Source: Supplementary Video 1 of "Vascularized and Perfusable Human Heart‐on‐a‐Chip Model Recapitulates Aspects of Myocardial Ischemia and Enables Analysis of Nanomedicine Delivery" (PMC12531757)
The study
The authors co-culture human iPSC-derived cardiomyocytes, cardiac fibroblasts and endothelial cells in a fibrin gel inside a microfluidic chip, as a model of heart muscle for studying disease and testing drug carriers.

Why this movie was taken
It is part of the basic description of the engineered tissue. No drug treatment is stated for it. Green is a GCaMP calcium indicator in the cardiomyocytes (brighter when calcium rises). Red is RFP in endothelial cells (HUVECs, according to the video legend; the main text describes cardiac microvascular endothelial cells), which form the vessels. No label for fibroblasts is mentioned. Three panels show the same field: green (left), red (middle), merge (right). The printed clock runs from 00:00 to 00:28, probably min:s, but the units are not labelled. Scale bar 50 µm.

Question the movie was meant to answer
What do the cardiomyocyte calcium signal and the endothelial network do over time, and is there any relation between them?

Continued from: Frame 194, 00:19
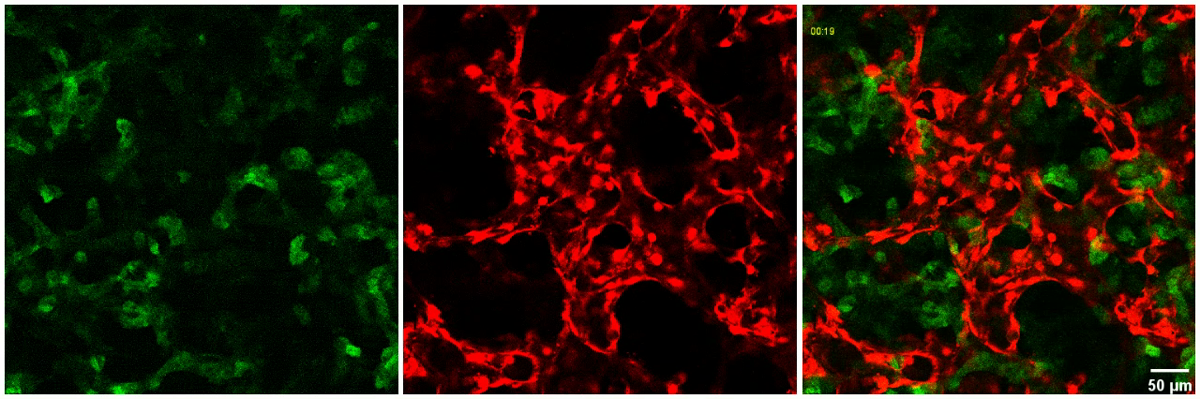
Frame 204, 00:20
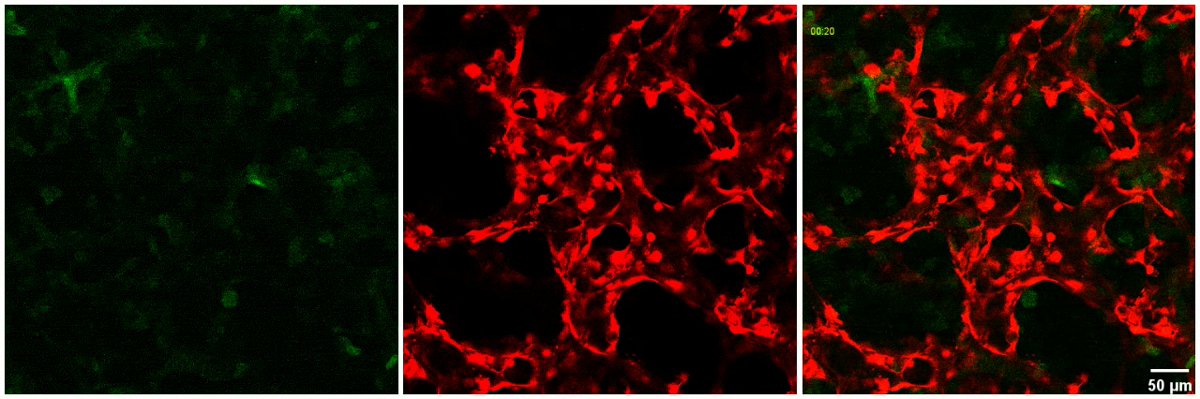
The cardiomyocytes clear much of the fourth beat's calcium in two image updates, keeping about a quarter of their GCaMP rise a second after the whole field lit, if the clock counts seconds. In the first update most cells dim, but the branched cluster brightens at its core and the small cell beside the cord sharpens into a narrow streak. Some neighbouring cells also change outline, so contraction or a focus shift probably contributes to these late peaks. Both then fade last, as before.

The rounded solo cell appears beside the cord in the large RFP-free gap only as the others go dark. It had no visible rise before this beat and was still dark almost a second after the upstroke, so lingering refractoriness now explains its silence less well than weak coupling or long delay. Its timing relative to the beats varies, making a pacemaker role unlikely.

The endothelial cords keep their connections and move back from about 1.4 to 0.4 µm of displacement, while small loops partly reopen, consistent with passive pulling and relaxation.

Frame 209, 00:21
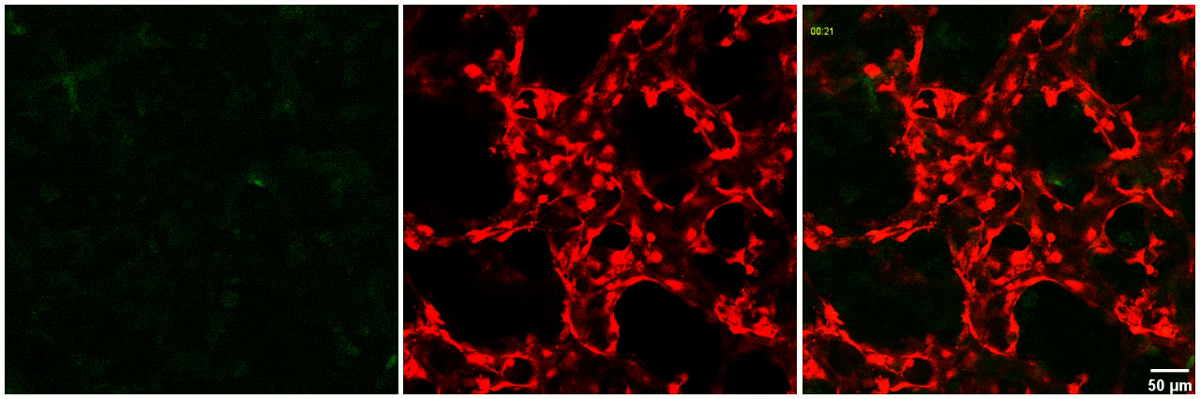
The cardiomyocytes finish most of the fourth beat's clearance and return to diastole. GCaMP falls to near background across the field in one image update, without a front. The branched cluster dims in place with its arms unchanged, which points to falling calcium rather than loss of focus. It and the small cell beside the cord again outlast the rest.

The rounded solo cell fades in the same step, so its late signal was brief. It rose alone before the first and third beats and then stayed quiet, while lighting late in the second and fourth, which had no solo rise. Refractoriness after a solo event therefore remains plausible, as does an independent rhythm drifting against the tissue's. Four beats cannot separate them.

The endothelial cords move only from about 0.4 to 0.2 µm of displacement, so their recoil was mostly over.

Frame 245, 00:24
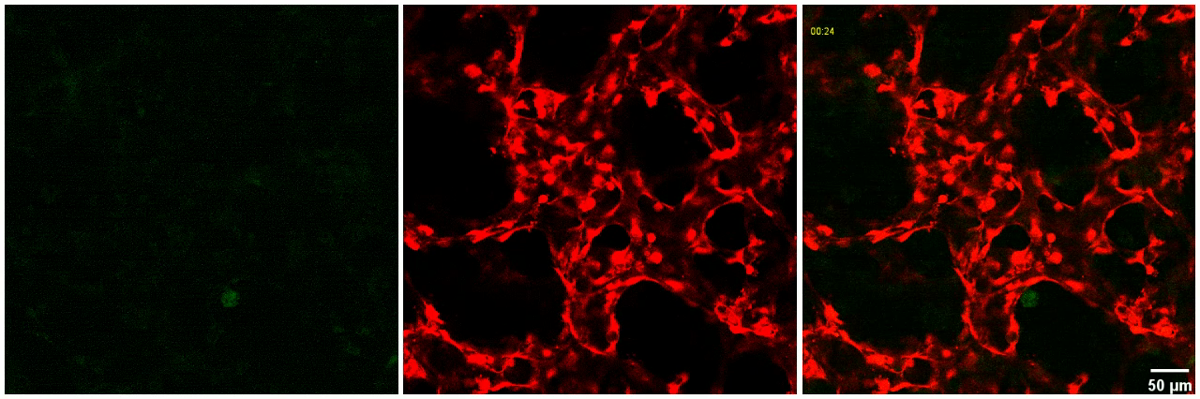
The rounded solo cell raises its calcium again while the other cardiomyocytes rest. It is lost in background for about three seconds, if the clock counts seconds, then becomes GCaMP-bright in one image update. The cords beside it hold still, so a focus shift is unlikely. This third solo rise supports spontaneous activity in a weakly coupled cell, either from its own pacemaking or from sarcoplasmic reticulum release.

Its visible rises now fall near clock 1, 8, 13, 20 and 24, so it has alternated between firing alone and lighting up late in a beat. That hints at a partial, repeating relation to the tissue rhythm rather than the freely drifting one I suggested, though the run is short. If the pattern holds, a beat should follow within about a second and this cell should stay quiet.

The branched cluster and the small cell beside the cord fade slowly, as after earlier beats. The endothelial network stays essentially still, so the solo rise exerts no visible pull.

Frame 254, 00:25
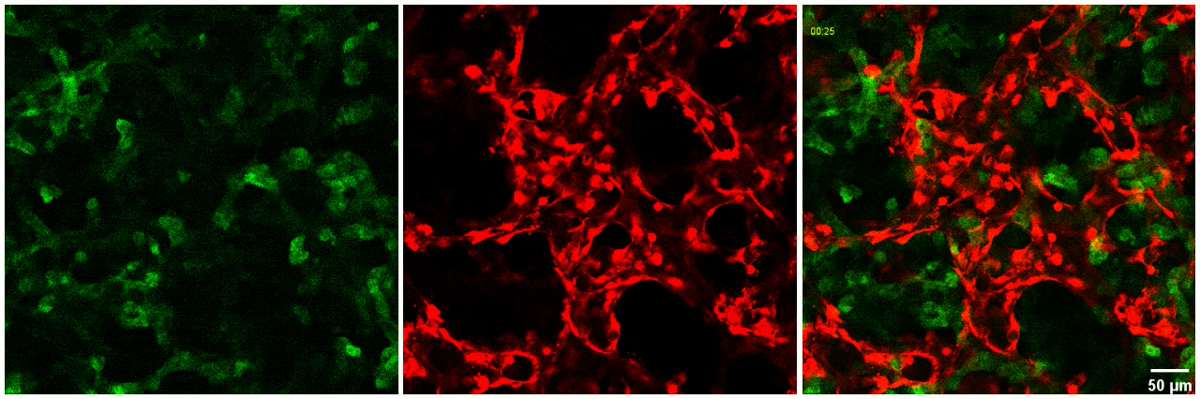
The cardiomyocytes fire a fifth tissue-wide beat, about six seconds after the fourth if the clock counts seconds, so the slow rhythm persists. GCaMP first rises only in cells along the same edge as in the fourth beat, then across the whole field in the next image update. The part lit in a beat's first image has ranged from a strip to nearly everything, as expected when beats fall at different points of a scan. A wave repeatedly entering from that edge is unlikely, because it would have to take about half a second to cross.

The rounded solo cell behaves as predicted: it is already fading when the edge cells light, and does not relight during the tissue's upstroke. Its solo rises have now preceded beats one, three and five, which strengthens the alternating pattern. Refractoriness after its own transient, with weak coupling, probably explains its silence. Beats two and four came without a solo rise, so the tissue does not need this cell as its trigger.

The endothelial network keeps its connections, but its cords are pulled by about 1.5 µm typically and up to 3.6 µm. They were almost still in the previous image, when only the edge cells had lit, so calcium again leads movement.

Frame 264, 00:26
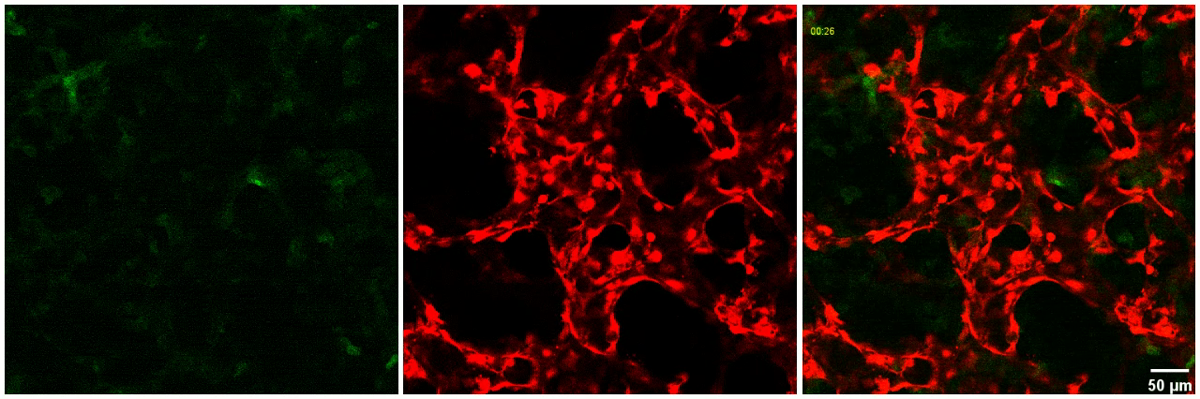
The cardiomyocytes clear the fifth beat's calcium in two image updates and keep only about a quarter of their GCaMP rise after about a second, if the clock counts seconds. In the first update, most cells dim further in the half of the field bordering the edge that lit first, with a few bright exceptions. A scan that reads that half last explains this, so the uneven decline is not evidence for a wave. In the second update, nearly all cells fall together.

The branched cluster keeps a bright core as its arms fade, and the small cell beside the cord narrows to a streak, repeating their slow or high-signal trait.

The rounded solo cell has not lit again so far, as after beats one and three, which it also preceded. That fits refractoriness after its own event.

The endothelial network keeps its connections while its cords return from about 1.2 to 0.4 µm of displacement and small loops partly reopen, consistent with passive pulling and recoil rather than remodelling.

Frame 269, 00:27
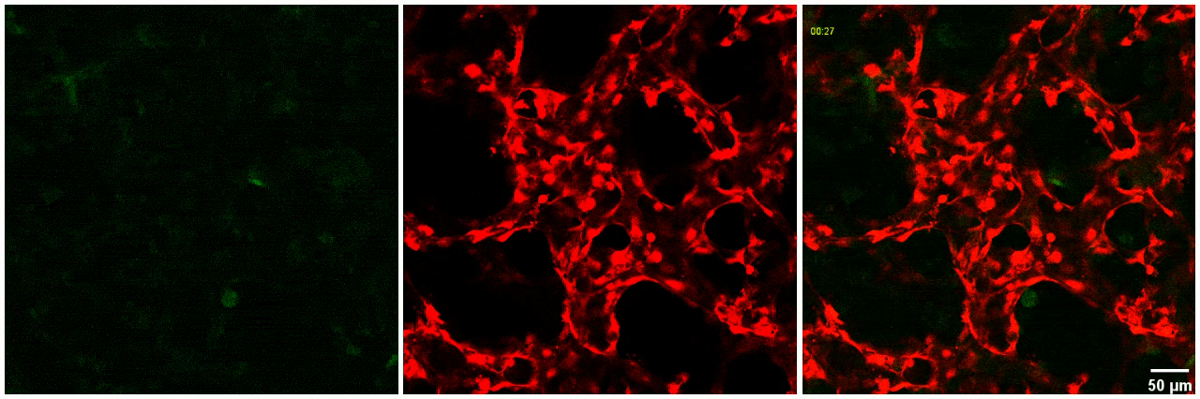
The rounded solo cell raises its calcium again while the rest of the tissue clears the fifth beat. It goes from background to a clear, modest GCaMP signal in one image update, beside the cord in the large RFP-free gap. The strict alternation no longer holds: this cell fired both before and after the same beat. Its last two rises are about two and a half seconds apart, if the clock counts seconds, so any refractoriness is shorter than that. A rise almost two seconds after the tissue upstroke is late for conducted excitation, which favours the cell's own pacemaking or sarcoplasmic reticulum release. Its gaps so far are about 7, 4.5, 7.5, 4 and 2.5 seconds, with no smaller rises inside the long ones, so it fires irregularly rather than on a steady clock of its own.

Other cardiomyocytes dim together, with the branched cluster and the streak-like cell again lasting longest. The endothelial cords barely move, consistent with relaxing muscle and no visible pull from the solo cell.

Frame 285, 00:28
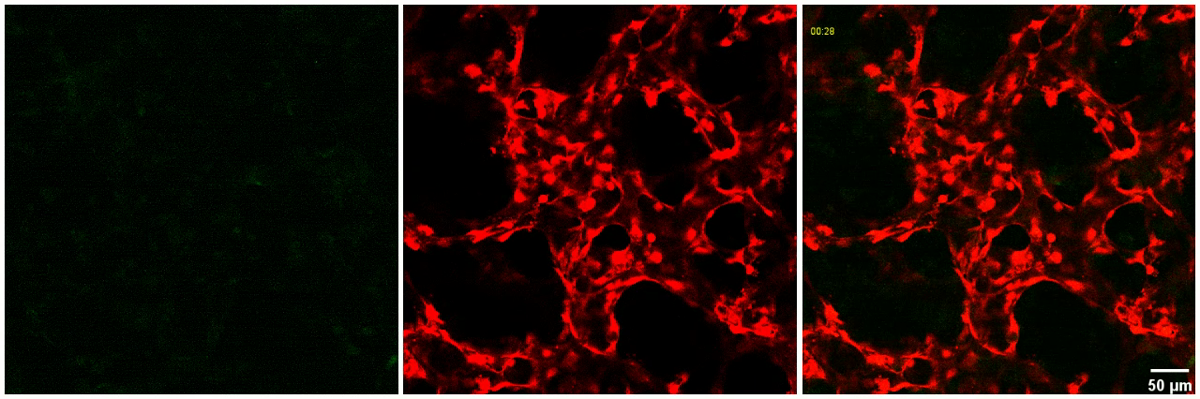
The cardiomyocytes complete the fifth beat's clearance and return to diastole. The rounded solo cell also clears its late transient, losing more than half in one image update and reaching background over about a second and a half if the clock counts seconds. The cords beside it stay still, so this is probably calcium removal rather than loss of focus. The branched cluster and streak-like cell fade to near background, as after earlier beats.

The cell at the field's edge keeps a faint signal, as in earlier diastoles, although it also joins each beat, so higher resting calcium or more indicator regains some weight over my reading of a fading transient.

The endothelial network does not visibly move or remodel, and its cords are back within about 0.2 µm of where they started. Across five beats, roughly 10 to 11 per minute, they were displaced by 1 to 2 µm shortly after every calcium rise and lay still in every diastole. This strongly supports passive pulling by contracting muscle, although vertical motion contributes to some outline changes. The movie does not show whether endothelial cells influence the rhythm.

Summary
The cardiomyocytes behave as a coupled, slowly self-paced tissue. GCaMP rises across the field in five beats, near clock 2, 8, 14, 19 and 25. If the clock counts seconds, the intervals are 5.5 to 6 seconds, or 10 to 11 per minute. In cardiomyocytes generally, action potentials pass through gap junctions, L-type calcium entry triggers sarcoplasmic reticulum release, and SERCA and sodium-calcium exchange then clear the calcium. Here the rise fills the field within one or two image updates of half a second, and most cells are near background one and a half to two seconds later. Diastole lasts about three seconds or more. A branched cluster and a small cell beside an endothelial cord stay visible longest after every beat, and one rounded cell also fires alone.

The endothelial cells keep one branching network throughout, with the same junctions and enclosed spaces at 00:00 and 00:28. In every beat the cords are displaced by 1 to 2 µm, and in places by more than 3 µm. They return to within about 0.2 µm of their starting places.

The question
The movie answers this largely. The calcium signal is clear: tissue-wide at 00:08, declining at 00:15 and 00:21, and near background at 00:00 and 00:28. The endothelial network neither remodels nor changes its connections. Cardiomyocytes lie around and between the cords, as the merged frame at 00:08 shows.

The timing relation is strong. The cords move in all five beats, in nearly the same pattern each time, lag calcium by 0.1 to 0.2 seconds on the rise and on the fall, and lie still in diastole and during solo-cell events. Most small loops that change shape narrow and then reopen, and a few do the reverse. Passive pulling by contracting muscle is the best explanation. Sideways movement accounts for most of the change, and motion through the focal plane probably adds some. Without blocking contraction, the cause is still inferred. The movie has no endothelial calcium reporter or flow, so it cannot show signalling between the cell types or perfusion.

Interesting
A rounded cell in a large RFP-free gap fires irregularly, alone near clock 1, 13 and 24, and late in beats two, four and five (near 8, 20 and 27). It could be a poorly coupled cardiomyocyte with its own pacemaking or spontaneous sarcoplasmic reticulum release. I am sure of the rises, but not of their cause. Faster voltage and calcium imaging, connexin-43 staining and ryanodine receptor block would help.

The small cell beside the cord keeps a larger share of its peak than its neighbours in every beat, so slower calcium handling is likely there, though movement into focus could add to it. The branched cluster as a whole declines like its neighbours and mostly looks persistent because it is bright, but its core peaks late. A ratiometric indicator, with contraction blocked by blebbistatin, would separate calcium from movement.

Beats four and five appear first along the same edge, but this is very probably not a pacemaker region. In scan order all five beats follow one smooth rise and fall, whichever part of the field lit first. A wave making the same pattern would need about half a second to cross, whereas conduction in iPSC-cardiomyocyte monolayers (about 9 to 11 cm/s, PMC7844414) would take about 5 milliseconds. A fast camera would be needed to find where the beats start.

